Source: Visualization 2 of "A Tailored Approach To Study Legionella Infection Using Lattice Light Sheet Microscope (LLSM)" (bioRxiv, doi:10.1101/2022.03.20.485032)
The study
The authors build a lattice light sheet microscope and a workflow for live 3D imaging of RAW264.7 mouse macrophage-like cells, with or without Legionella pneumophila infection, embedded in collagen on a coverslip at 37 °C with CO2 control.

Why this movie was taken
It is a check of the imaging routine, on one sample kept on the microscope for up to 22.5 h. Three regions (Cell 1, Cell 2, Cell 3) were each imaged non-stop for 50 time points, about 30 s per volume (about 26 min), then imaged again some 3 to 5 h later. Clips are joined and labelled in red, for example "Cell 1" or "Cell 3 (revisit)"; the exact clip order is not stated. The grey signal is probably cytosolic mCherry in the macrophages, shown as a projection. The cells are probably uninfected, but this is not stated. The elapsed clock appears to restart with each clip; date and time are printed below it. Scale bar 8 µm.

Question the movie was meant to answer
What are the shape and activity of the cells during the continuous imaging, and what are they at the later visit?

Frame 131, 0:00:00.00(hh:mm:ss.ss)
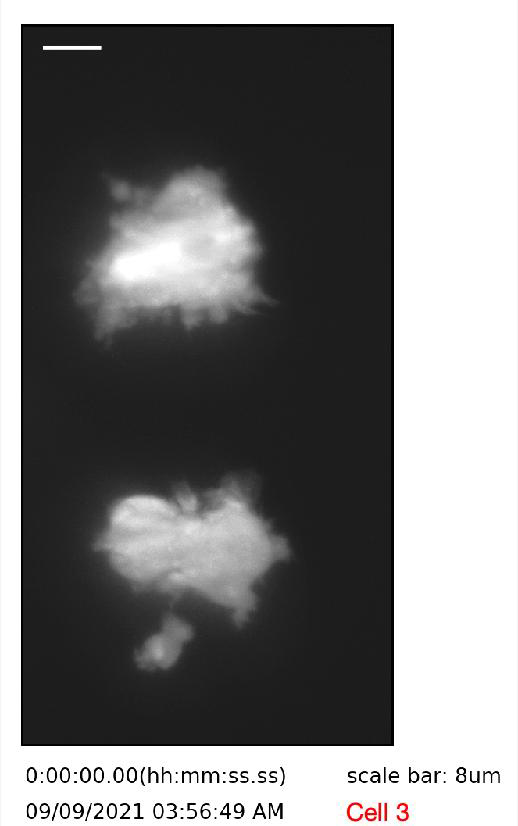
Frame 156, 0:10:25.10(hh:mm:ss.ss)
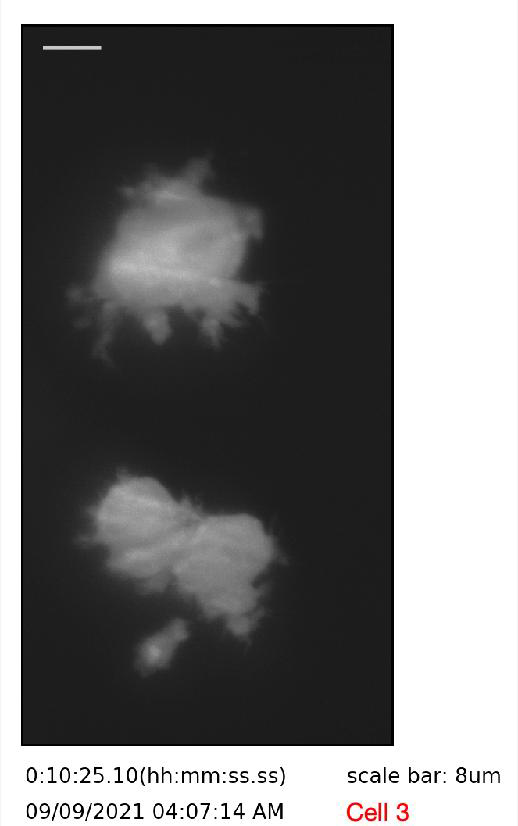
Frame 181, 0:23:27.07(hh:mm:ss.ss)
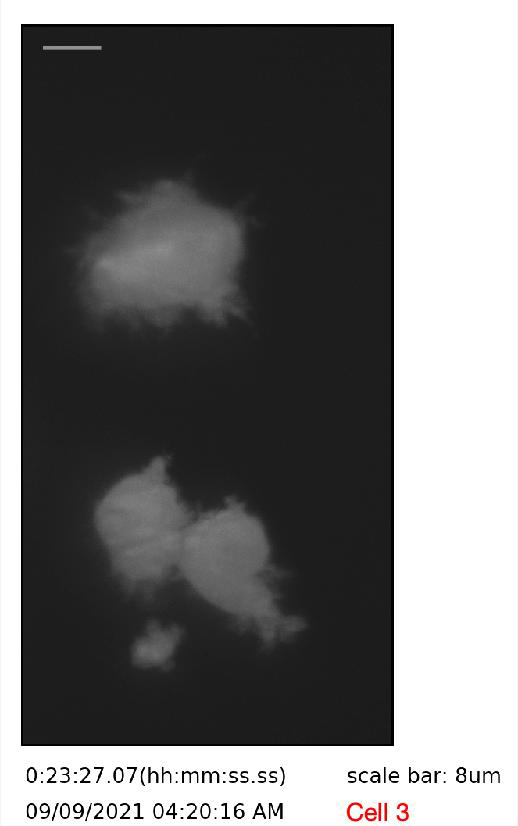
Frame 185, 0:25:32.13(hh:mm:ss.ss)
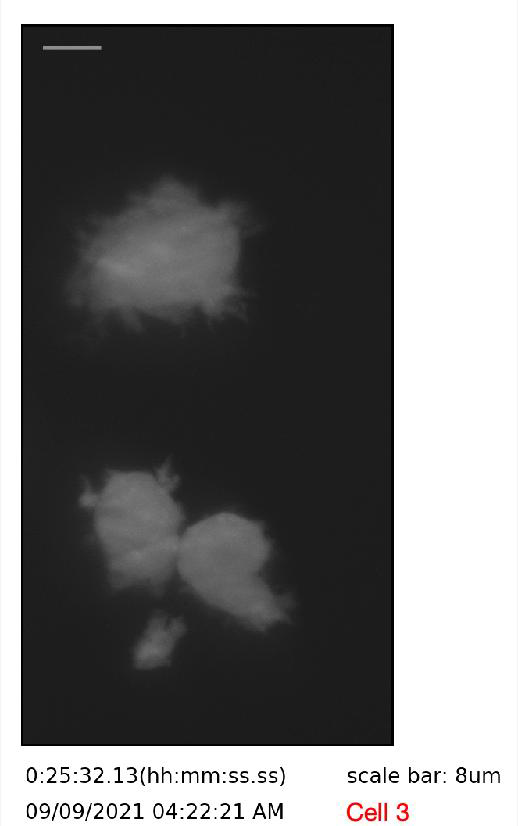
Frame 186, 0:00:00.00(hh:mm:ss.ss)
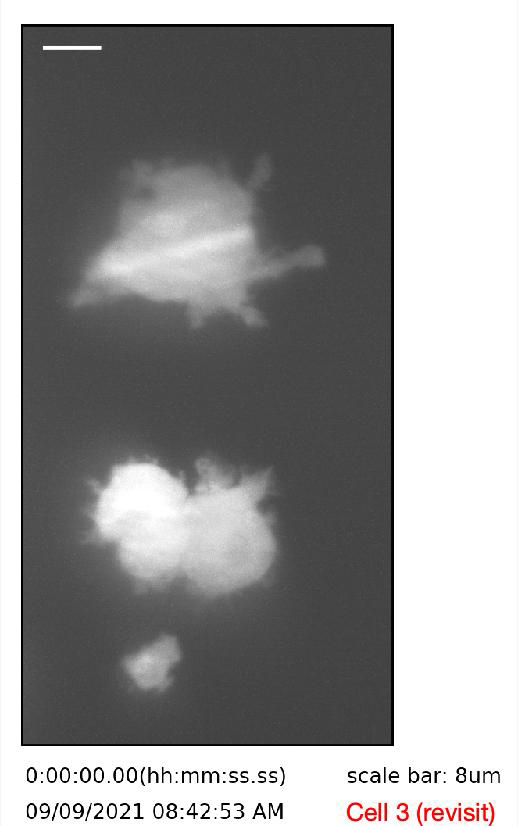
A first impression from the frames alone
A process tip stays fixed while its shaft disappears, leaving an isolated round knob that is then lost. Frames: from about 7 to 16 min the tip of this thin process keeps nearly the same position relative to the cell, within roughly 1 µm by eye. It becomes a round knob at about 13 min. By about 16 min the knob stands alone with no visible strand to the cell, and it is gone by about 19 min. The notes do not describe this. Inference: the tip may have been anchored to collagen while the shaft thinned, then been shed as a membrane-bound remnant, much as cells can leave vesicles on retraction fibres. A strand too thin to hold visible cytosolic mCherry, or one outside the projected depth, is the main alternative.

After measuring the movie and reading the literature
Beaded process not shown to be shed
A thin process on one macrophage swells into a bead that looks cut off from the cell, but a faint strand can be measured in 11 of 13 frames, including the one said to show isolation, so shedding is not shown, although the bead's final disappearance was not resolved.

The question is whether a macrophage in collagen sheds the end of a thin process, or whether the end only looks detached. The direct tests, raw 3D stacks and a membrane or collagen marker, are not available, so the cause and the membrane's continuity stay untested. Everything below concerns one process on one cell.

The process is real. On the lower left corner of the upper cell in the Cell 3 clip it swells into a knob. In 10 of 10 frames from 158 to 167 (about 11.5 to 16 min) the knob moves in steps of 0.4 µm or less. Before that it is less steady. It is gone by frame 171, about 18 min.

The claimed isolation at 16 min is not there. I measured the weakest point of the ridge between knob and cell in 13 frames, 158-170. It exceeds the strictest of three controls in 11 of 13, including frame 167, where it is 9.1 against a control maximum of 3.0. Frame 165 fails, but the ridge is back 30 s later. Frame 170 also fails, and this matters, because it is the last frame with the knob: whether the knob was still attached when it vanished is unknown. Maximum projections hide a strand dimmer than the cell's halo, which may explain both gaps; equally, a ridge in projection could be another strand crossing in depth.

Other evidence is mixed. Spikes come and go beyond the knob, and between 167 and 168 its bright centre shifts 1.2 µm towards the cell, as expected of a connected, retracting process, though a change of shape could contribute. A tight aperture shows the knob's bleach-corrected signal rising, but a wider box shows it roughly flat from 158 to 166, so I do not claim that cytoplasm flowed in. No new bright spot appears at the cell edge in frame 171, so retraction itself was not seen.

One similar bulb in the Cell 1 clip nearly separates and then moves back towards its arm over frames 51-55. None of the four other movies opened can test this.

The paper does not describe the event; it uses the movie to show that cells remain alive and active, and Figure 3 does not show it. Blebs that grow and shrink along protrusions are known in macrophages in 3D matrix, and vesicles on filopodium tips in RAW264.7 cells. Migrasomes last about 200 min.

My conclusion is ordinary turnover of a beaded process, connected through frame 169 with about 85% confidence. Release at the very end remains possible at about 10%.

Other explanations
1. Shed remnant (migrasome or filopodial tip vesicle), about 12%. For: round body about 2 µm across, nearly still for 5 min, no clear ridge in frame 170, lost in 30 s. Against: ridge seen again in 166-169 after the gap, new spikes beyond the knob, movement towards the cell, no fragment afterwards. Break-off between 169 and 171 is not excluded.
2. Knob from another cell or debris at another depth, about 3%. Against: it develops continuously from the process over frames 149-161.
3. Display, focus or bleaching artefact, about 2% for the knob itself. Bleaching is real (body 152 to 118 over frames 150-170) and helps hide the neck.
4. Bending of a connected process in depth: compatible with the leading explanation and counted with it.
Collagen anchorage of the tip: untested, no collagen channel in this movie.

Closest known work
Nearest behaviour: PMC3782453 (passages read): in Theileria-transformed macrophages in matrix, blebs expand and retract along filopodia-like protrusions, sampled every 15 s. Same: swelling and shrinking on a protrusion in 3D. Differs: infected bovine cells, Matrigel, expansion from the base.
PMC10585809 (passages read): RAW264.7 macrophages make 0.5-1.5 µm vesicles on filopodium tips, on 80-120 nm tubes, proposed to disconnect. Same: cell line, bulb near the end of a thin process. Differs: electron microscopy and isolated vesicles; here no release is shown.
PMC6750930 (passages read): macrophages leave about 30 nm membrane particles during filopodium movement; far smaller.
PMC5674152 (passages read): migrasomes held by integrins on retraction fibres, mean lifetime about 200 min; differs in duration and cell type.
PMC8375126 (passages read): lattice light sheet tracking of RAW264.7 filopodia and ruffles; no isolated knob in the passages read.
Left as new: nothing established; only one example at 30 s per volume.

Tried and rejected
My first report said that a neck was present through frame 170 and that the knob's signal rise suggested inflow. With controls, frame 170 fails and the rise is not seen in a wide box; both claims are withdrawn. An earlier bridge score was biased by the knob's edge and the halo gradient and was replaced by a check. The saddle score agrees for 165 but also gives low values for 150, 164 and 169 (-0.1, -1.6, -0.4). The noise in a check includes a cell and was replaced in a check. Tracker positions after frame 170 follow other structures and were ignored. In Cell 1 a threshold gave separate pieces while row profiles show low values of 43-51 in the neck; that case was not scored with the a check controls.

